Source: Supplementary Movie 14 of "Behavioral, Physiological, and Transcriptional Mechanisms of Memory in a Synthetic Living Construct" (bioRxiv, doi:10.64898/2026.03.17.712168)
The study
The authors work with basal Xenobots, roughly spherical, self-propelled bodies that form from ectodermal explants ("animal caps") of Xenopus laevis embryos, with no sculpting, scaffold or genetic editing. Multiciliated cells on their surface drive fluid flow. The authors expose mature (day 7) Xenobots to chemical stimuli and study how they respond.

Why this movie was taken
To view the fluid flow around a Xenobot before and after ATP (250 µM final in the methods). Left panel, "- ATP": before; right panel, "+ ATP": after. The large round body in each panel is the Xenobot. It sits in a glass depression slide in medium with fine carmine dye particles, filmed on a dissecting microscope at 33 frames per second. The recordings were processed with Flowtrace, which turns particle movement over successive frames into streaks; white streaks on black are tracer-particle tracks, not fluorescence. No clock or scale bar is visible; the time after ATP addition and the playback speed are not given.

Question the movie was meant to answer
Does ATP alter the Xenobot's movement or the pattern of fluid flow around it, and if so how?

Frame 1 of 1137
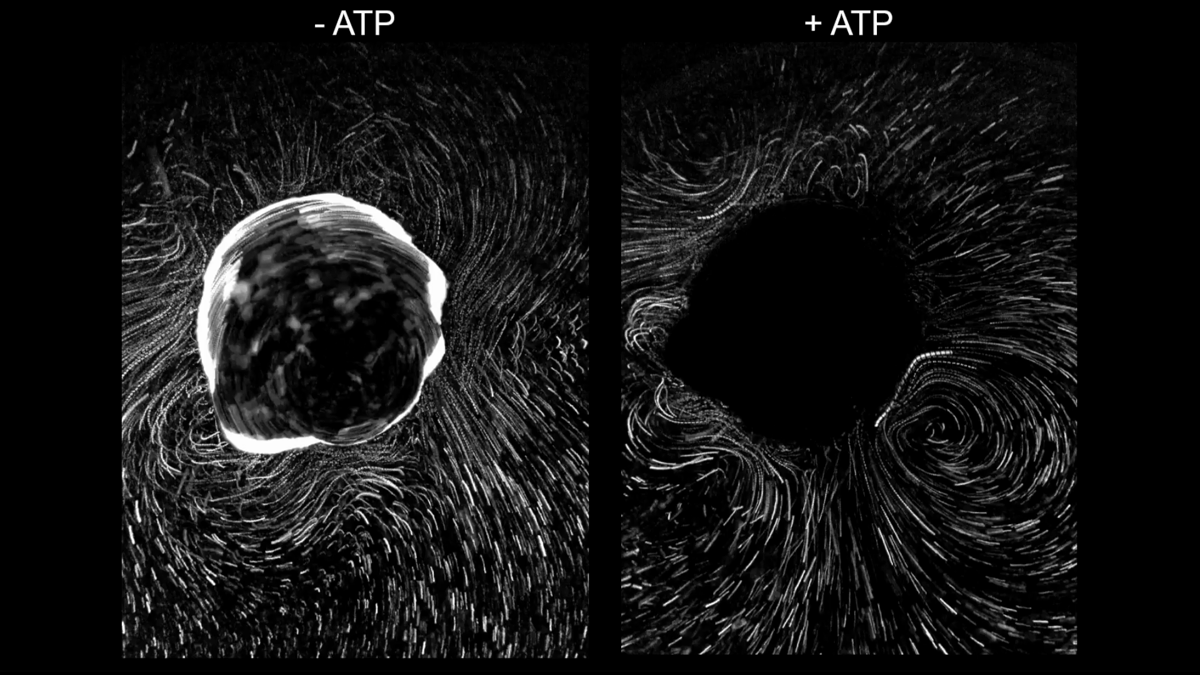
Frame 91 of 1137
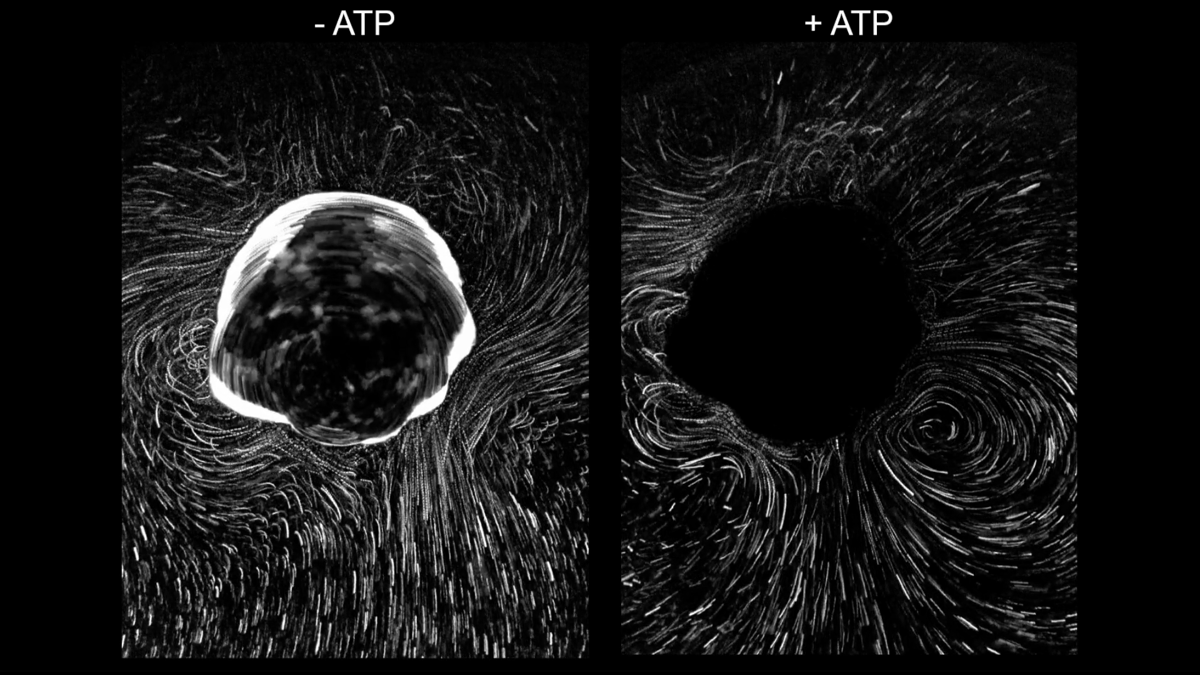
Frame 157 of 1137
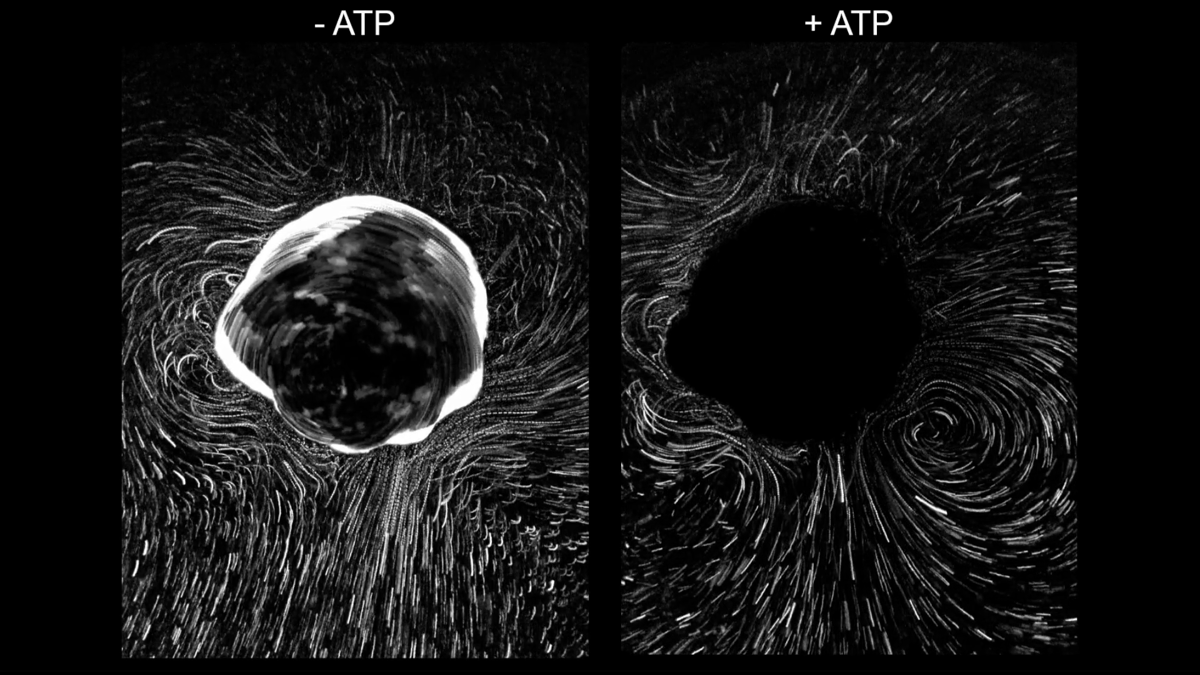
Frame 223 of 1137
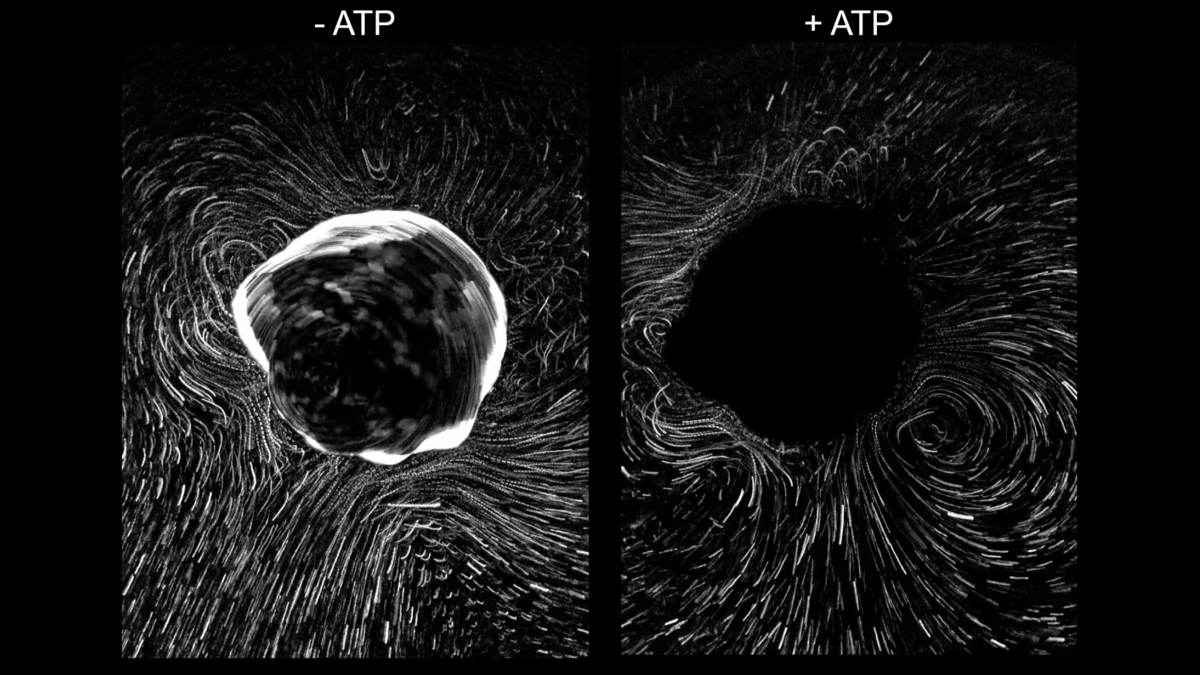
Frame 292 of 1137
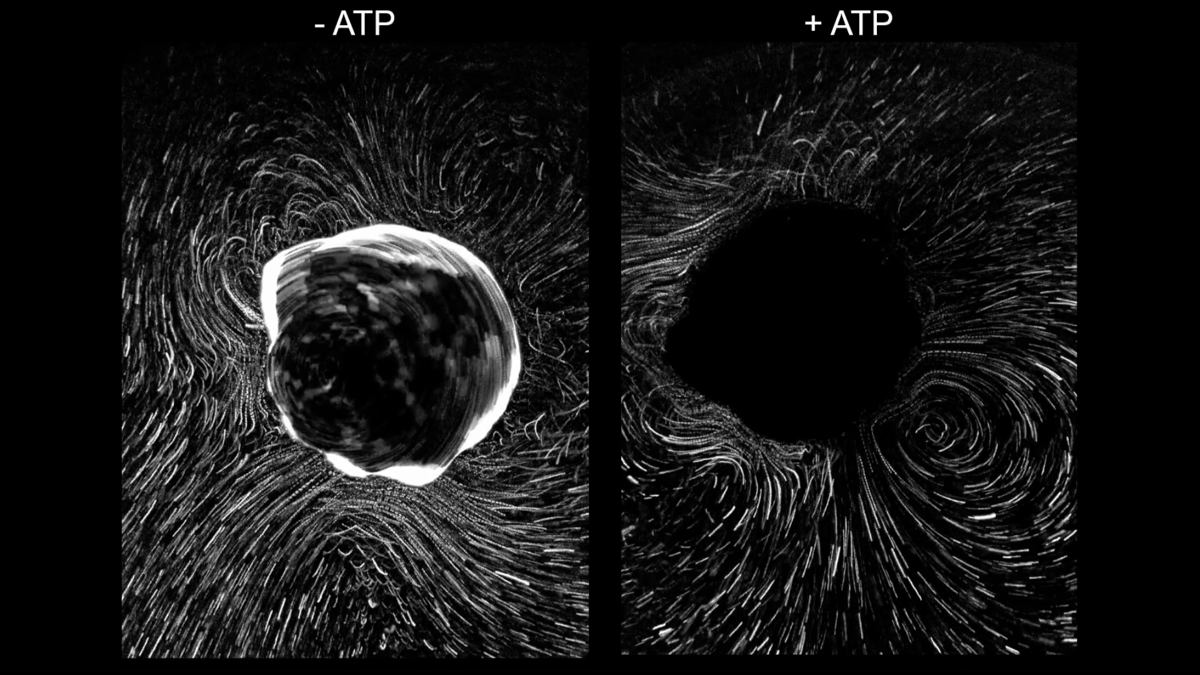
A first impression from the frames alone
The body shows no visible jitter although nearby flow keeps fluctuating, which favours a held body over balanced thrust. Seen: with ATP the body stays dark and its outline and orientation do not change through the first pass, yet loops by the left bulge and above the body open, close and rearrange. Established: in viscous flow a free body moves as soon as net force or torque is unbalanced, so full arrest in the plane needs two force components and one torque to vanish together and stay so. Inference: if the changing loops reflect changing ciliary force, a free body should rock slightly. Absence of visible motion therefore favours adhesion, mucus tethering or friction on the glass over a fine balance of thrust. The argument weakens if the loops only show tracers at different depths, or if jitter is below the sensitivity of the streak processing. This bears on a choice the notes left open.

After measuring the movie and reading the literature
ATP-stopped Xenobot still pumps but barely moves
After ATP, one ball of frog skin kept pumping water steadily while its outline stayed put to within about half a pixel; in a second movie another ATP-stopped body stayed as still until its dish was shaken and then glided away, which fits weak contact with the floor but does not prove it.

What is untested comes first: nobody filmed the contact between body and floor, nudged this body, or repeated ATP off the floor. Any cause below is inferred.

A Xenobot rests in a dish and moves by pumping water with its surface cilia. ATP stops it. The first reader argued that a body so still beside a fluctuating flow must be held, because a free body would rock.

The stillness is real in this one body. Its outline stays within about 0.35 px and 0.3 degrees for the whole first pass, and the same fit recovers injected half-pixel shifts. The body is 231 px wide. Against perfect stillness, two specks inside the outline creep 2-3 px. Before ATP the body turned roughly 12 degrees every 40 frames.

The fluctuating flow is not confirmed. Near-body speed is 0.76-0.81 px per frame in five blocks with an almost constant mean direction. Loops at the left bulge and upper flank match poorly between times, but no worse after 480 frames than after 48, so they are locally unsteady or overlap in depth. The jitter argument therefore loses its main premise: a steady flow need not rock a balanced body.

The conclusion gains some support from one other body. In Movie 3 a Xenobot circles at about 2 px per frame, locks after ATP, and stays within 0.4 px for over 400 frames, at least a thousandfold slowing. After the arena is shaken it glides 55 px, about four diameters, while the arena mark is still; it neither recoils nor resumes circling. In the paper's five bodies peak flow falls by only about a third (Fig 3H). A free body would need force and torque to cancel extremely closely; a settled body gripped weakly by the floor would not. I put that at about 50%.

Several facts weigh against it. Four of nine bodies still turned under ATP (Fig 1J). Flow was not measured in the Movie 3 body, so persistent pumping and release were never seen together. The shake may have diluted ATP, stirred the medium or tipped the body down the curved floor. Movie 3 used agarose; this movie used glass. The untreated body may itself have slowed late in its pass (not clean).

The paper reports arrest and the shake, and credits collapsed, uncoordinated thrust. The passages I read consider only snagging on debris. Searches found no such report; Trichoplax pauses because its cilia stop (abstract). The point is mechanical and fairly ordinary, but it matters for reading arrest as lost coordination.

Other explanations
1. Balanced thrusts on a free body, about 17%. For: the flow is steady, so a steady balance needs no continual correction; authors credit changed coordination. Against: 1 of 1 Movie 3 body stays sub-pixel for over 400 frames, which needs two forces and a torque to vanish to about 0.1%. Flow was not measured in that body.
2. Collapse of drive in the contact zone or overall, with a heavy body simply resting, about 20%. For: authors' 'collapse of thrusts', large low-flow areas; in Movie 3 flow could have stopped. Against: vigorous side flow persists in Movie 14. Overlaps the best explanation, as residual drive must still be resisted.
3. Firm adhesion or elastic mucus tether, about 8%. For: complete lock. Against: shaking moves the Movie 3 body with no recoil (1 of 1); motion returns after wash per text. Untested on glass.
4. Processing hides motion, about 5%. Against: injected 0.5 px shifts recovered; moving bodies light up in 3 of 3 movies.

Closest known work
Nearest, opened: source preprint 10.64898/2026.03.17.712168. Same: arrest under ATP with cilia still beating, and a shake test. Left as new: the sub-pixel bound on stillness, the steady flow beside it, and tracking of lock and glide in Movie 3; the contact reading is an inference.
PMC5823443 (opened, selected passages): Xenopus laevis embryo skin goblet cells as a mucus assay; no ATP-induced adhesion in the passages returned.
PMC12467051, AggreBots (opened by keyword; no matching passage).
Abstract only: PMC10811512 (Anthrobots, varied motility, no ATP arrest); PMC4558020 and PMC5612019 (Trichoplax pauses because cilia stop, whereas here pumping continues); PMC11427011 (ATP raises calcium and mucin release in rat conjunctival goblet cells).

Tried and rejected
Far-field fit for net force: not done; the view reaches about two body radii near a wall, so 1/r cannot be told from faster decay. Movie 16 colour decoding: contaminated by arrows and bad frames. Fine-step rotation of the -ATP body: hull matching jumps, not used. The -ATP saturated rim shrinks late (about 7,500 to 4,500 px by frame 561) while flow continues; if real, the body slowed before any ATP, which would count against an ATP-specific hold, but it is not cleanly measured. First Movie 3 tracker jumped to the shake caption; replaced by a local tracker. Searches on tethered ciliated swimmers returned mostly human swimming.

